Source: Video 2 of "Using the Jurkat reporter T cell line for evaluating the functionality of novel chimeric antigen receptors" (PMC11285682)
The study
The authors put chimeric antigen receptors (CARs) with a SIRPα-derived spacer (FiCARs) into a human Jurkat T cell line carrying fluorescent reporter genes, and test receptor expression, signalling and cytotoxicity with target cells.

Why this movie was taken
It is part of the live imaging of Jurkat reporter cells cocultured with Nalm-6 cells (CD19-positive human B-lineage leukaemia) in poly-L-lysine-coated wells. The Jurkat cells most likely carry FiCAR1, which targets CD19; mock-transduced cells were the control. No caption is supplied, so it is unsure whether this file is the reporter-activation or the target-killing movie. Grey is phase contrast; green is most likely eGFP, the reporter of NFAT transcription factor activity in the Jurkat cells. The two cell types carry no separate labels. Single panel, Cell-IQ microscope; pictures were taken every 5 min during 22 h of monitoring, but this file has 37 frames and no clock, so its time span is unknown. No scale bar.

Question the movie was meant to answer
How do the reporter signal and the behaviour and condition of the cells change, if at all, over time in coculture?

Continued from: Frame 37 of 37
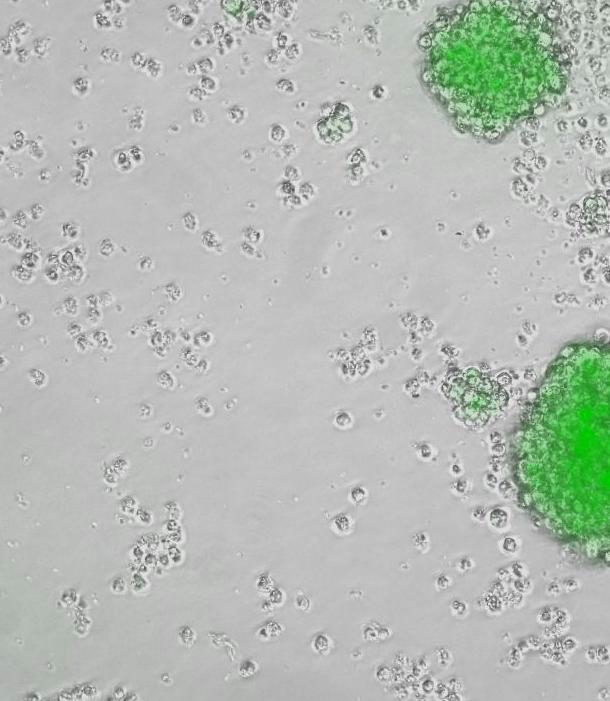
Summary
From other work, CAR binding to CD19 raises calcium and sends NFAT into the nucleus, where it drives eGFP. Because eGFP matures slowly and persists, it records past signalling. By frame 1, the reporter was already on in a large loose aggregate, a small one and a few single cells, among many granular, probably dying cells.

Adhesion then reorganised these cells. By frame 7 positive cells had formed a pair and a trio, and by frame 12 the trio had grown to at least four cells. The large aggregate rounded by frame 17 and was a compact sphere by frame 33. A second large aggregate entered from frame 18. Smooth cells mostly held together while granular neighbours were exchanged (frames 28–37), and the small aggregate probably captured a positive cell near frame 34. Currents or rolling probably drove most movement, although nearly a third of scattered cells held their place from frame to frame after the opening frames, probably stuck to the coated floor. At one frame per 5 min the file would span 3 h; if it covers the whole 22 h, frames are about 37 min apart. The true interval is unknown.

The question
The movie answers partly. eGFP persists without convincing spread to scattered cells (frames 1, 17, 37). It is not static everywhere: total eGFP in the small aggregate rises by about a quarter by frames 15–19, a half by 27–33 and roughly 60% by the end, compared with frames 4–9, while the positive pair stays level. Recruited cells or continued NFAT-driven synthesis could cause this. In the large aggregates the growing positive area comes mainly from entering view (frames 28, 33, 37), and the first holds steady once nearly whole (frames 28–37). Stacking prevents reading brightness as NFAT output per cell: the pair brightens up to twofold when its cells overlap (frames 10, 27, 33) without a matching gain in total.

Behaviour is clearer: positive cells gather into cohesive groups, which round and rearrange. Condition is mixed from the start; granular cells stay abundant, and fewer smooth cells remain single, partly because they joined clusters. Without lineage or death markers, or an identified mock-transduced control, the movie shows neither CD19-dependent activation nor killing. No lysis was resolved.

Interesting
1. Large aggregates became compact, with an eGFP-positive core and poorer rim (frames 17, 28, 33), though some rim cells are positive (frame 31). Activated Jurkat cells may sort inward, or targets may coat them. Rounding is fairly certain; true layering is not, since thickness brightens the centre. Test with lineage dyes, confocal sections and LFA-1 blockade.

2. Smooth cells stayed bound while granular cells were repeatedly lost (frames 31–32, 36–37). Small eGFP-poor bodies that stayed on a single positive cell (frames 7–12) and on the pair (frames 13–17) are exceptions, and could be bound targets or remnants. Failing cells may lose active integrin adhesion, or clusters may protect their members. I am moderately sure of the difference, unsure of the cause. Test with annexin V and a membrane-impermeant DNA dye, comparing survival when clustering is blocked.

3. Positive cells touched or were ringed by eGFP-poor cells without brightening, and one weakly positive cell faded while bound to a smooth eGFP-poor cell for most of the movie (frames 8–36). These contacts may be nonspecific, too brief, or between refractory cells. Confidence is low, given focus, overlap and reporter delay. Test with calcium imaging, labelled Nalm-6 and CD19-knockout targets.

